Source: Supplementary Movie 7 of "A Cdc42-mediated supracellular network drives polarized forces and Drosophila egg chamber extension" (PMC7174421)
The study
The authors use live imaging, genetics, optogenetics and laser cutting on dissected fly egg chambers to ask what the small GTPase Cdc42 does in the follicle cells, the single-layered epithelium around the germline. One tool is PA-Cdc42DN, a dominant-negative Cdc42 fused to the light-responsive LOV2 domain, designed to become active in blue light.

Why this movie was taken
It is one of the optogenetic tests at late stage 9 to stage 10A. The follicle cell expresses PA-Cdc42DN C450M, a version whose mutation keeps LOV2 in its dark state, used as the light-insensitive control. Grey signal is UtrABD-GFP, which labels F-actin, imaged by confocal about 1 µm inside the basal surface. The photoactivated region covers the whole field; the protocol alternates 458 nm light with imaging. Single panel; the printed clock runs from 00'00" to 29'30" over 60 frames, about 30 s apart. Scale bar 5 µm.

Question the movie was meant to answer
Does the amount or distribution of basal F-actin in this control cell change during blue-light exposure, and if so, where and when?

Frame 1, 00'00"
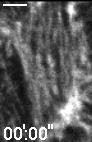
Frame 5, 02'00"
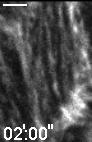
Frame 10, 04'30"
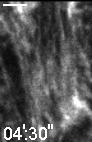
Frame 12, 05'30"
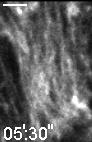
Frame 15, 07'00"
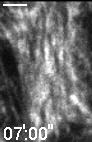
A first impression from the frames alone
Border patch and mid-cell network look roughly antiphasic, not just independently timed. Seen: the patch is broad and very dense while mid-cell F-actin is waning or low (about 00'30"-01'30", 09'30", 13'00", 16'00", 20'00"-22'30", 28'30"). It shrinks to a streak, mesh or small foci when mid-cell is high (06'30"-07'00", 10'30", 18'30"-19'30", 25'00"). The two fall together briefly near 15'00", but the patch is dense again at the 16'00"-16'30" low. The notes called this an independent schedule; across the whole movie an ordered, alternating relation fits better. Inference: a limited pool of actin or nucleators could shift between a contractile bundle network and a border (possibly protrusive) network, or medial Rho kinase-myosin activity could suppress border assembly. If a neighbour owns the patch, relaxation of this cell could be coupled to assembly in the next one. Caveats: the patch saturates, is cut by the image edge after 10'00", is blurred at 18'00"-19'30", and two seams break the series.

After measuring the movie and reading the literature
Bright actin border patch alternates weakly with mid-cell
In one control fly egg-chamber cell, the brightest part of an actin patch at the probable cell edge tends to be brighter when the actin cables in the middle are dim, but with only about one cycle in each of three short stretches, focus changes and two breaks in the recording, a true alternation is not demonstrated.

The deciding tests come first. Antiphase needs several cycles in one uninterrupted, in-focus series, more than one cell, and a marker for who owns the patch. Here there is one cell, three 20-frame runs of about one cycle each, and no marker. The only other F-actin movie shows no negative border relation, though that cell is not oscillating. Ownership and cause cannot be tested.

Follicle cells at this stage carry pulsing basal stress fibres and a separate border actin network. The mid-cell pulse is plain: F-actin changes two- to three-fold. The border patch is also real: a broad mass at the start, a streak at 6'30"-7'30", dense again at 9'30", 13' and 20'-22'.

Whether they alternate depends on the measure. The patch mean in a fixed box is nearly flat (r -0.08, -0.21, +0.36), and patch area changes sign with threshold. Only the core is negative in 3 of 3 runs (-0.58, -0.49, -0.52), none significant alone. Jointly p is 0.054 one-sided, 0.108 two-sided, and mismatched runs give -0.67 to +0.75. The core is brighter in low than in high mid-cell frames in 3 of 3 runs (p 0.041, uncorrected), and 36 of 57 steps go in opposite directions (p 0.060). Its maximum falls in low mid-cell frames in 3 of 3 runs, but chance gives that one time in five; its minimum falls at high mid-cell in only 2 of 3.

Clear exceptions exist. Both signals fall in frames 3-8 and 57-60. In runs 2 and 3 the core follows sharpness (0.91, 0.82), and frames 37-40 are blurred; after sharpness the correlation is -0.51, -0.24, +0.19. The field is re-cut at 20/21 and 40/41.

A conserved actin pool is poorly supported, since total in-plane signal rises with the mid-cell and some other border regions brighten with it. Suppression by myosin is untested.

The source paper uses this movie as a no-effect control and plots a fairly flat central/lateral ratio. Its Fig. 5h shows a one-way medial-to-border shift after Cdc42 inhibition next door; Supplementary Figs 6, 7 and 9 show no time course of border against centre. The nearest published result is from late stage 10B, where Rac1-driven ruffles precede actomyosin pulses by one to three minutes. Integrin mutants show the opposite sign.

What is kept: in one cell, a weak tendency for the patch core to be brighter when mid-cell actin is low. I score it low; it needs z-stacks, a membrane marker and many cells.

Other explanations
1. Focus or tilt artefact for most of the relation. For: core-sharpness r 0.91 and 0.82 in runs 2 and 3, visible blur 18'00"-19'30", the opposite top-left arc brightening (80 to about 135) as this patch faded. Against: in run 1 core-sharpness r is only 0.37; sharpness also falls when the mid-cell fills with diffuse signal, so it is not a clean focus measure. About 22%.
2. True coupling with a lag, e.g. a border ruffle before the medial pulse as reported for late stage 10B (PMC11001887), or medial ROCK-myosin activity suppressing border assembly. For: core maxima at frames 3, 28, 44 precede the mid-cell rise by about 6, 7 and 2 frames. Against: that lead is inconsistent, the 3 of 3 has a chance probability of 0.20 to 0.48, and lag curves differ between runs. About 13%.
3. Limited shared actin pool. For: sign of the core correlation. Against: patch mean hardly moves; whole-field mean rises and falls with mid-cell (67-115), so in-plane signal is not conserved; the left junction in run 2 (+0.50) and left border in run 3 (+0.68) rise with mid-cell. About 3%.
4. Neighbour owns the patch and relaxation here drives assembly there. Not excluded, not testable without a marker. About 2%.

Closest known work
Nearest: PMC11001887 (opened): in late stage 10B follicle cells pulsatile Rac1 precedes local ruffle growth by about 3 min, and basal actomyosin pulses follow 1-3 min later in the same region. Same: border protrusion and F-actin pulses are ordered in time in this tissue. Differs: later stage, Rac1 and membrane readout, local and sequential, not antiphase. Left as new: only a possible border-patch-versus-mid-cell F-actin alternation at stage 9-10A, in 1 cell, not demonstrated.
PMC5865161 (opened, passages): ROCK flows from junction to medial cortex ahead of myosin; junctional Rho1 does not visibly pulse. No border F-actin trace found.
PMC5399299 (opened, passages): UtrABD F-actin oscillates; E-cadherin loss moves F-actin from medial region to junction. Steady-state redistribution, not a cycle.
PMC7263567 (opened, passages): without integrin F-actin shifts to cortical protrusions whose area rises WITH myosin, the opposite sign; mutant cells.
PMC7174421 (source, opened): two networks separated in space; one-way redistribution in Fig. 5h.

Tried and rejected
Fixed-box mean, area at four thresholds, core pixels, brightest 150 pixels, linear detrending, lag scan, sharpness partialling, phase-randomised surrogates, mismatched-run pairing, off-cell comparison, chance of peak timing, step signs. Because so many measures were tried, the single one-sided p of 0.041 is not taken as proof. Saturation: 2% of pixels or fewer at or above 250 in the field, too few to explain the mean traces but it caps patch peaks. Drift within a run: 0.4 px or less per frame. Rescaling of each frame to a fixed range: p1 and p99 vary. One 30-min series: rejected because of the seams. Positive control: upper versus lower mid-cell r 0.84-0.97, so a clear shared signal is found.

